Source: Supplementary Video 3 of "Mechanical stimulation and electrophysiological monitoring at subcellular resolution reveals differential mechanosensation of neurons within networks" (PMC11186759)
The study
The authors combine atomic force microscopy (AFM) with electrode-array recording and fluorescence imaging to press on single cultured rat cortical neurons and study how they respond to different kinds of mechanical stimulus.

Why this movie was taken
It shows a neuron under static compression of its soma at about 5 kPa. For this imaging, neurons from E-18 Wistar rat embryos were grown on glass coverslips, with the AFM mounted on an inverted confocal microscope. In the protocol, a 5 µm bead glued to the AFM cantilever is lowered onto the soma until the set force is reached, held at constant height for 60 s, then retracted. Green is the calcium sensor GCaMP6s (brighter when calcium rises), which also outlines the cell. The grey background appears to be a transmitted-light image; the large dark shape is probably the shadow of the cantilever, but it is not labelled. Single panel. The printed clock runs from 0.00 to 275.45 s; the times of contact and release are not stated. Scale bar 10 µm.

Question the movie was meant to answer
What happens to the neuron's shape, surface and fluorescence before, during and after the soma is compressed?

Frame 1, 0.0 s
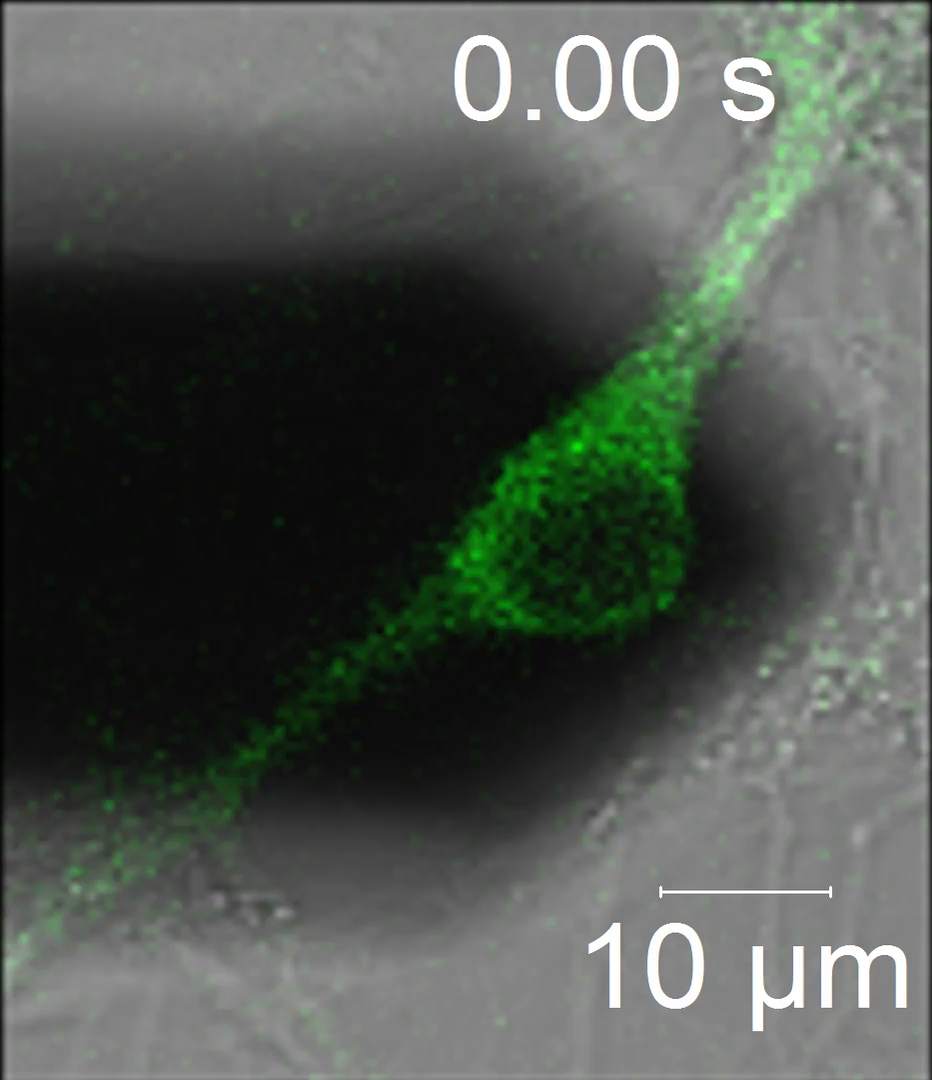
This cultured cortical neuron keeps its resting cytosolic calcium very low, typically around 100 nM, by pumping calcium out of the cell and into the ER, so that a brief influx can act as a signal. Firing opens voltage-gated channels. Pressing the soma could also admit calcium through stretch-activated channels, or through a membrane leak if the surface tears. What resists the load is the plasma membrane with its actin-spectrin cortex, the cytoplasm with its microtubules and neurofilaments, and the stiffer nucleus. The bead at about 5 kPa tests whether these parts deform and recover, and whether calcium homeostasis holds.

At this point the neuron looks intact and probably at rest. The soma, roughly 14 µm across, tapers smoothly into a thick process, probably the main dendrite, and a thinner one at the opposite end, with no blebs or breaks. GCaMP6s fills the cytoplasm at modest, grainy brightness and is largely absent from the rounded nucleus, which sits to one side of the soma. This exclusion fits a sensor carrying a nuclear export signal and an intact nuclear envelope. One frame cannot establish the calcium baseline. The probable cantilever already overlies the soma, but its shadow does not show whether the bead is touching.

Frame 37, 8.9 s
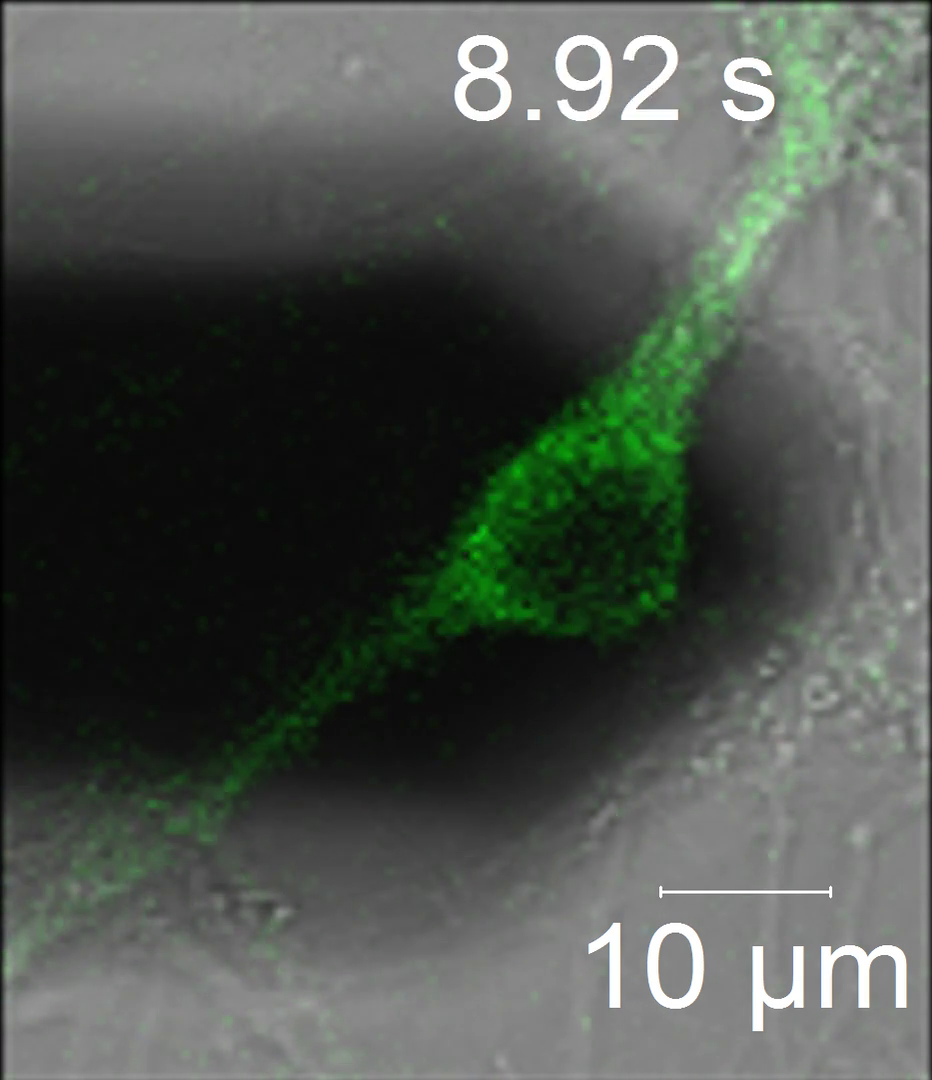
The neuron is holding its resting state: over these 9 s GCaMP6s shows no rise in the soma or either process, so cytosolic calcium appears steady at the level the sensor can resolve. With a frame every 0.5 s, and a sensor that in other neurons rises in about 200 ms and decays with a time constant near 700 ms after one spike (sensory neurons in vivo, PMC5898788), a burst of spikes should have stood out. Averaged over the cell, the signal varies by only 1-2% between frames, so the grain would hide only a small, brief signal.

The cell body also keeps its form. The soma still tapers smoothly into both processes without blebs, and the nucleus still excludes the sensor, so nothing suggests that the plasma membrane or nuclear envelope has failed. The soma outline and nuclear edge differ slightly between frames, but no more than the grain of a single scan would give. The simplest reading is a baseline before loading, though gentle contact that neither deforms the soma sideways nor admits detectable calcium would look the same.

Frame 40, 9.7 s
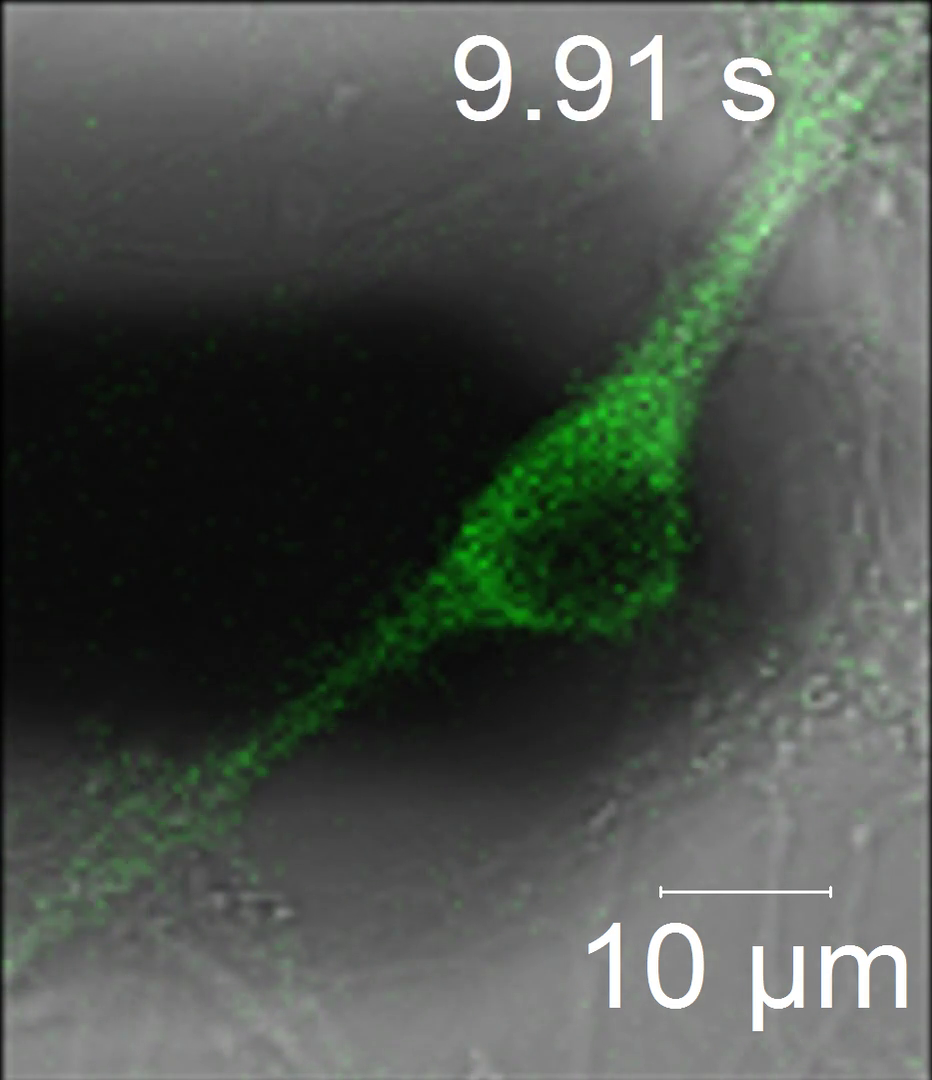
The neuron is not being loaded yet: its shape and calcium signal stay at baseline while the cantilever above it moves. Within one frame the lever's edge blurs and its shadow lightens beside the cell, which means it has gone further out of focus. A lever coming down onto a cell near the focal plane should instead sharpen, so it has probably lifted slightly before the real approach.

The soma keeps its area of about 200 µm², and its outline stays within 0.1-0.2 µm of where it was. The nucleus keeps its size, about 10.5 by 7.5 µm, and its position. Single scans make its edge beside the dendrite look flatter, but averaging a few frames removes the change, so this is grain rather than a nucleus pushed aside. GCaMP6s does not rise in the soma or either process, and the outline remains unblebbed with the sensor kept out of the nucleus, as expected of a cell that nothing has touched.

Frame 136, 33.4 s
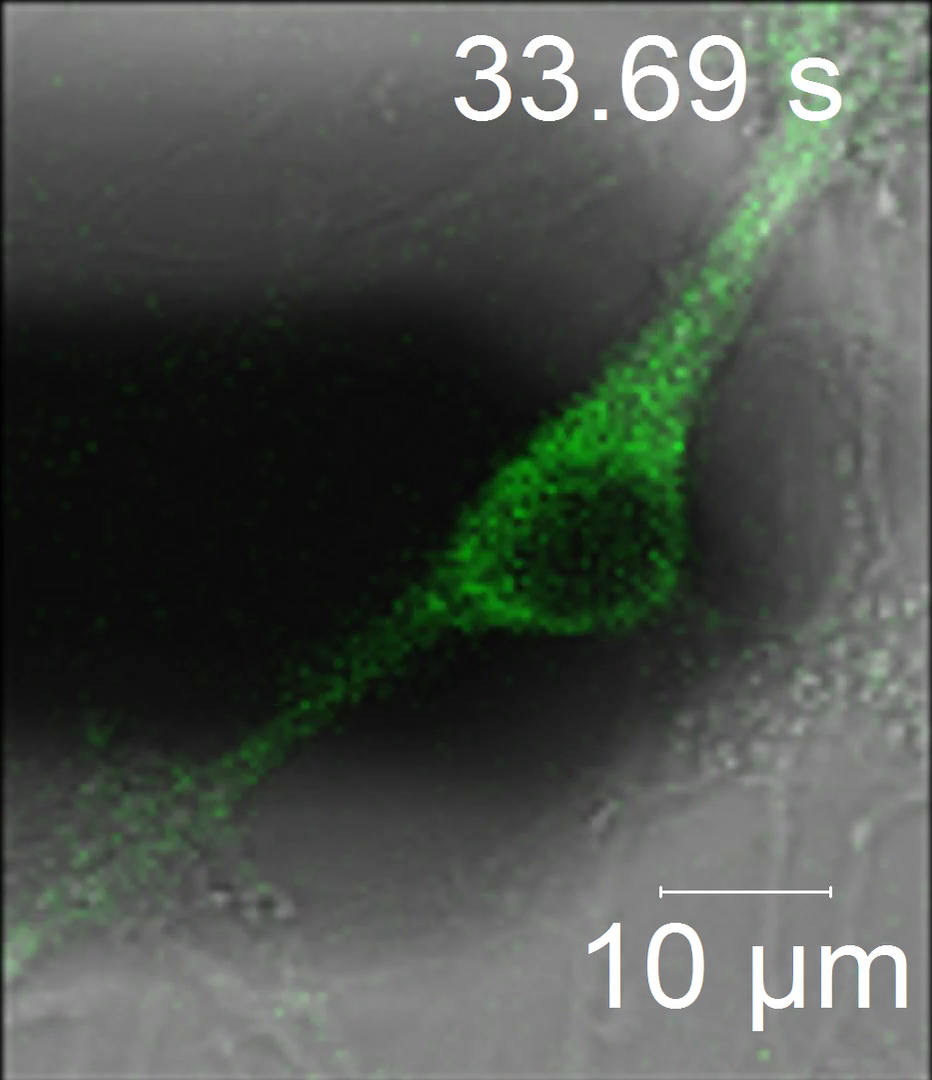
The neuron remains at rest over these 24 s, with no mechanical or calcium response. The soma's area, outline and taper into the dendrite stay the same, and so do the size and position of the nucleus. Small differences at the junction between soma and dendrite come and go within the grain of single scans, without progressive flattening or spreading. The cantilever stays blurred at the level it took up at about 9.4 s, well out of focus, so the bead is probably clear of the cell. Contact too light to spread the soma at all cannot be excluded by shape alone.

GCaMP6s stays grainy but steady in the soma and both processes, apart from the slow dimming of a few percent that bleaching would give. With nothing admitting calcium, pumps and ER uptake are probably holding it near baseline. The sensor stays out of the nucleus and the soma edge remains free of blebs, consistent with intact nuclear and plasma membranes. This stretch therefore serves as the cell's unloaded reference.

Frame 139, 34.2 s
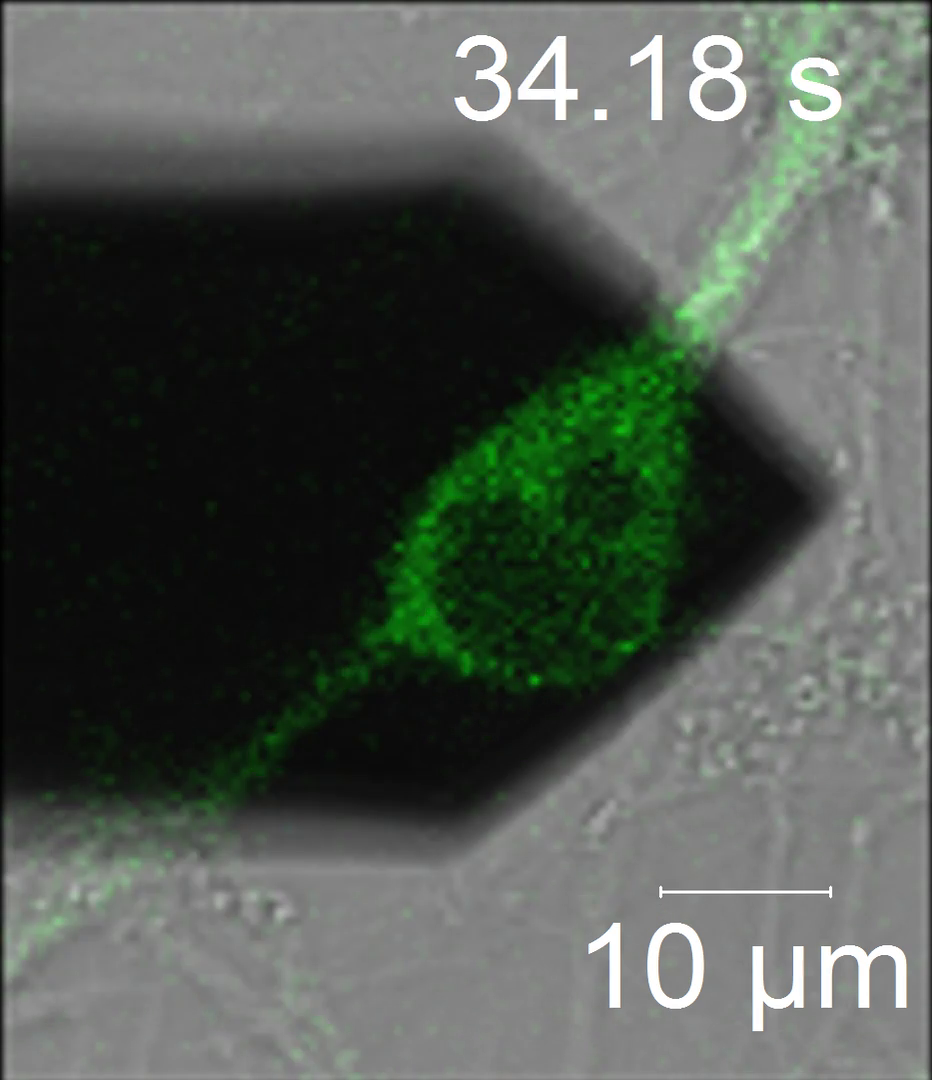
The bead is now loading the soma, which flattens and spreads within one frame. The cantilever sharpens from a blurred shadow into a distinct tip over the cell as it descends toward the focal plane. The soma margin moves out by 2-3 µm on the side away from the dendrite and toward the thinner process, and the soma's area in this section grows by about 40%, from roughly 200 to 285 µm².

The nuclear profile grows from about 10.5 by 7.5 µm to 13.5 by 9.5 µm, as expected if compression squeezes a nearly constant volume sideways. A second, round sensor-poor area, roughly 5 µm across, appears between the nucleus and the dendrite. A strip of cytoplasm separates it from the nucleus, and it is about as wide as the bead, so it is most likely the bead's dent in the cell surface rather than part of the nucleus. The nuclear centre also brightens by more than half at once, probably because a flattened nucleus has cytoplasm closer above and below it. Some of the widening may reflect a lower cell passing differently through the section.

GCaMP6s does not flare: the cytoplasm beside the nucleus and both processes keep their previous brightness, and the dendrite's paler look comes from brighter transmitted light. Half a second is too short to rule out later calcium entry. No blebs or gross membrane rupture are visible.

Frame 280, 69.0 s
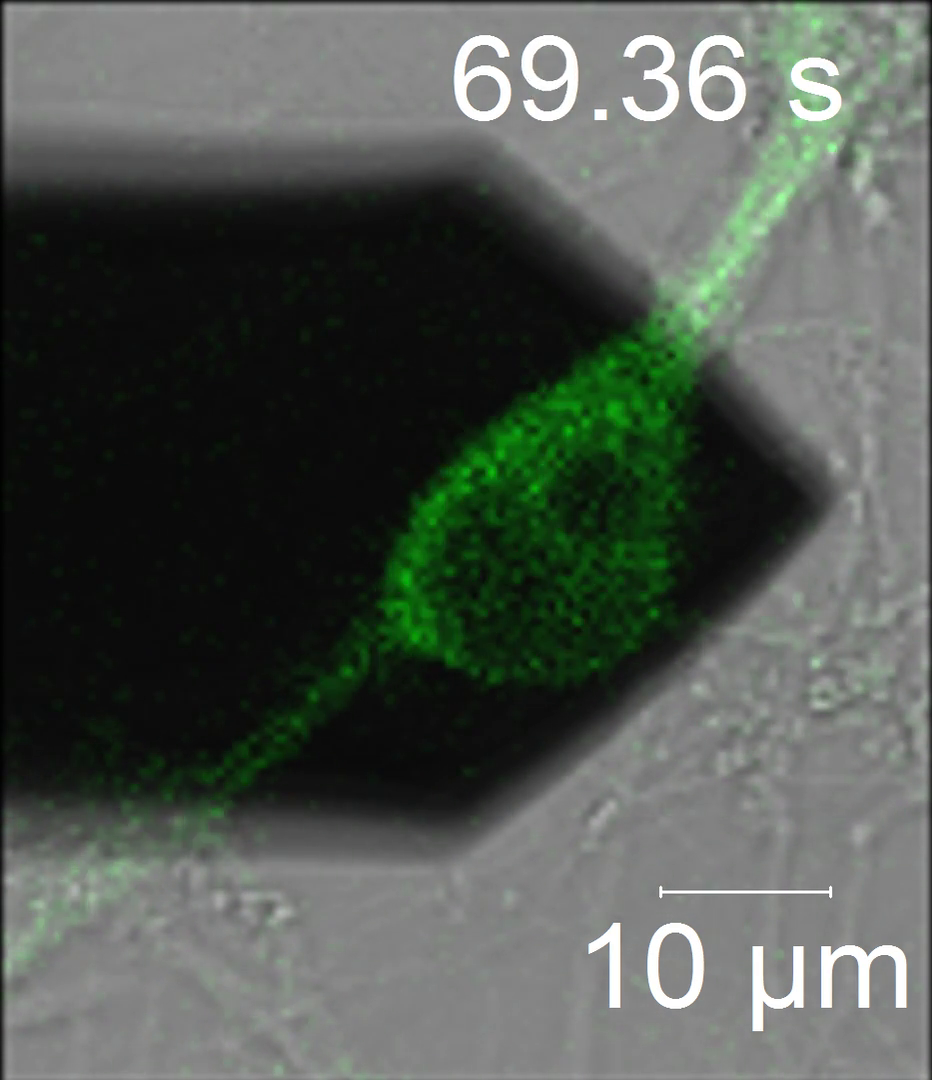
The compressed soma is holding its new shape without a visible calcium response. Over 35 s it stays broad, with no further spreading or retreat, and the cantilever keeps its position and focus. That fits the constant-height hold: the deformation is fixed, while cytoplasm and cortex probably flow and remodel so that the force falls, which imaging cannot show.

The round sensor-poor area near the dendrite persists in the same place at the same size, and a strip of brighter cytoplasm keeps it apart from the nucleus. A dent held open by the stationary bead explains this best; an organelle is not excluded. The nuclear profile stays enlarged and its centre stays more than half again as bright as before loading. That rise came with contact and has not grown since, so it fits cytoplasm brought closer to a flattened nucleus better than sensor leaking in, which should build up over time.

GCaMP6s stays near its earlier level in soma and processes, apart from slow dimming of a few percent, which argues against a sustained influx: either stretch-activated channels open little or adapt, or pumps match the entry. The whole-cell signal shows no jump above about 3%, so only a small transient could have been missed. The absence of blebs and of abrupt loss of sensor suggests the plasma membrane remains sealed.

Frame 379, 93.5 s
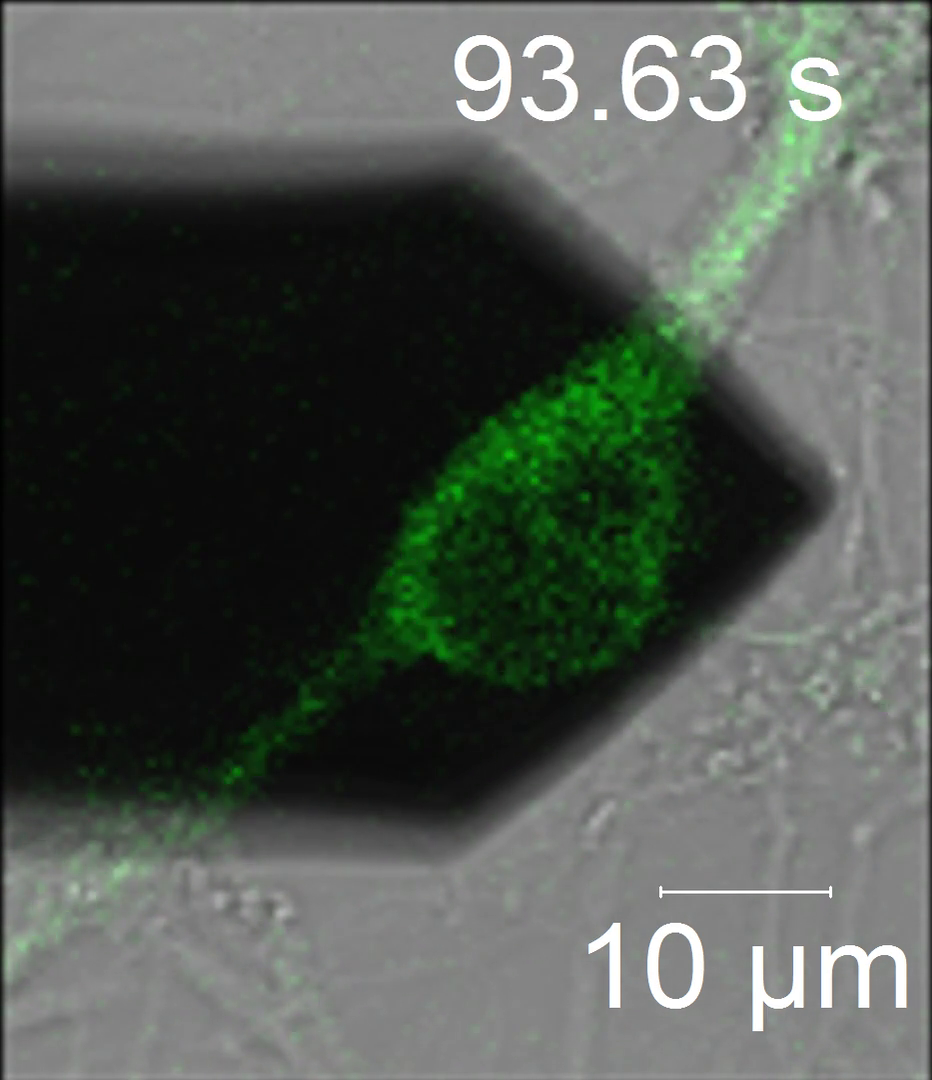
The compressed neuron remains in a mechanical steady state, with no visible calcium response. About 59 s after the soma spread, it is still broad, and its margin neither creeps outward nor draws back while the cantilever stays put. Any cytoskeletal relaxation under the bead is therefore happening without further change in cell outline. If the 60 s protocol applies, release should be close.

GCaMP6s shows no flare or progressive rise in the soma or either process, which extends the case against sustained influx through stretch-activated channels or a torn membrane. The sensor-poor nuclear region does not progressively fill, so the nuclear envelope probably still acts as a barrier.

The strip of sensor-containing cytoplasm between the nucleus and the smaller round area stays present throughout: it looks faint in some single scans, but averages of a few seconds show it at nearly constant brightness, about twice that of the areas on either side. The two are therefore separate structures in this section, an enlarged nucleus and, beside it, what is most likely the dent made by the bead. A deep fold of one nucleus, joined above or below this section, cannot be excluded.

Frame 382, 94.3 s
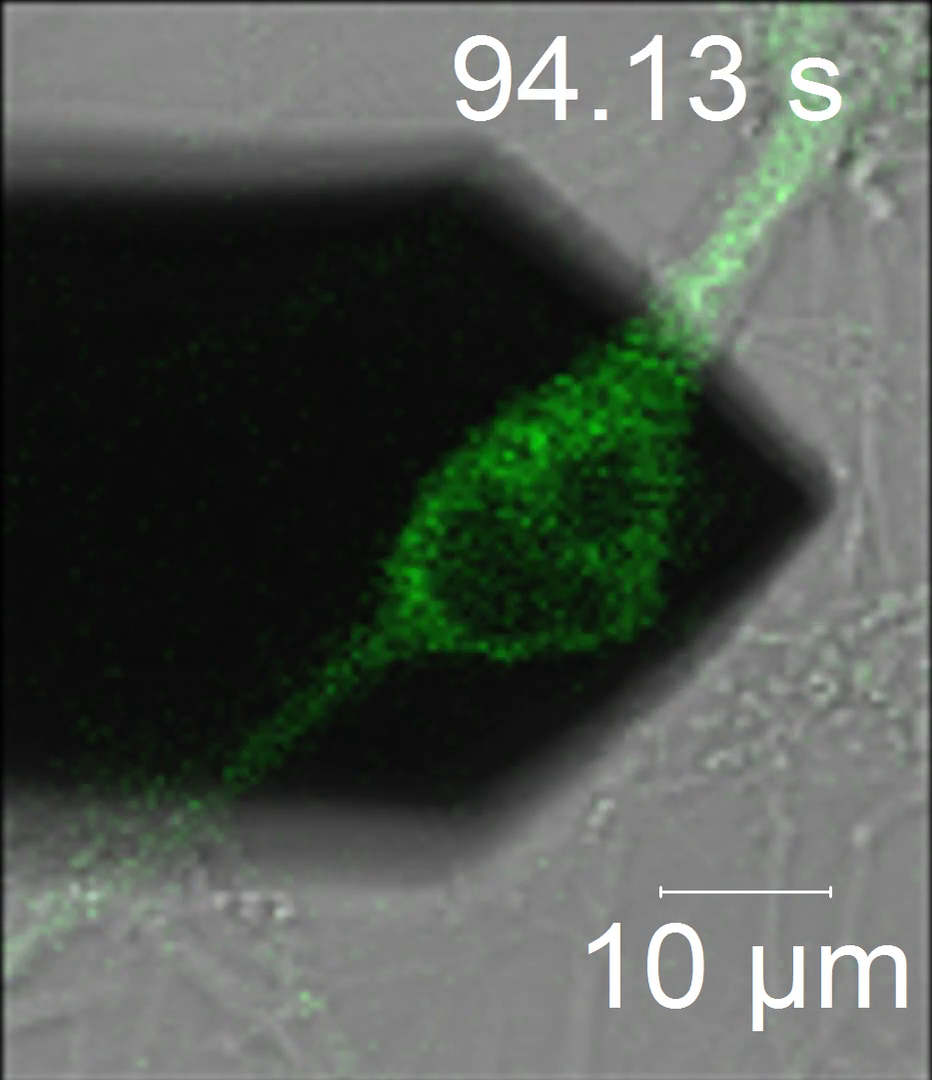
The neuron is starting to recoil as the bead lifts, and this single scan catches the moment. The image is built line by line: the dendrite side, apparently scanned first, still shows the compressed soma under a sharp cantilever. On the side away from the dendrite the cantilever edge is already blurring and the soma margin has drawn in by a little over 1 µm. This comes about 60 s after the soma spread, matching the programmed hold. Such a fast retreat suggests elastic energy stored in the cortex, cytoskeleton and probably the nucleus, so the cell did not flow fully into its flattened shape. Bead adhesion pulling the soma upward could also narrow this section.

The round sensor-poor area is still present, but it lies in the part that still matches the hold, so it says nothing yet about how fast the dent relaxes. The part of the nucleus recorded after the lift began is rimmed by thin, continuous cytoplasm, with no sign of sensor spilling into it.

GCaMP6s does not flare and no blebs appear, though it is too early to exclude a calcium response to release.

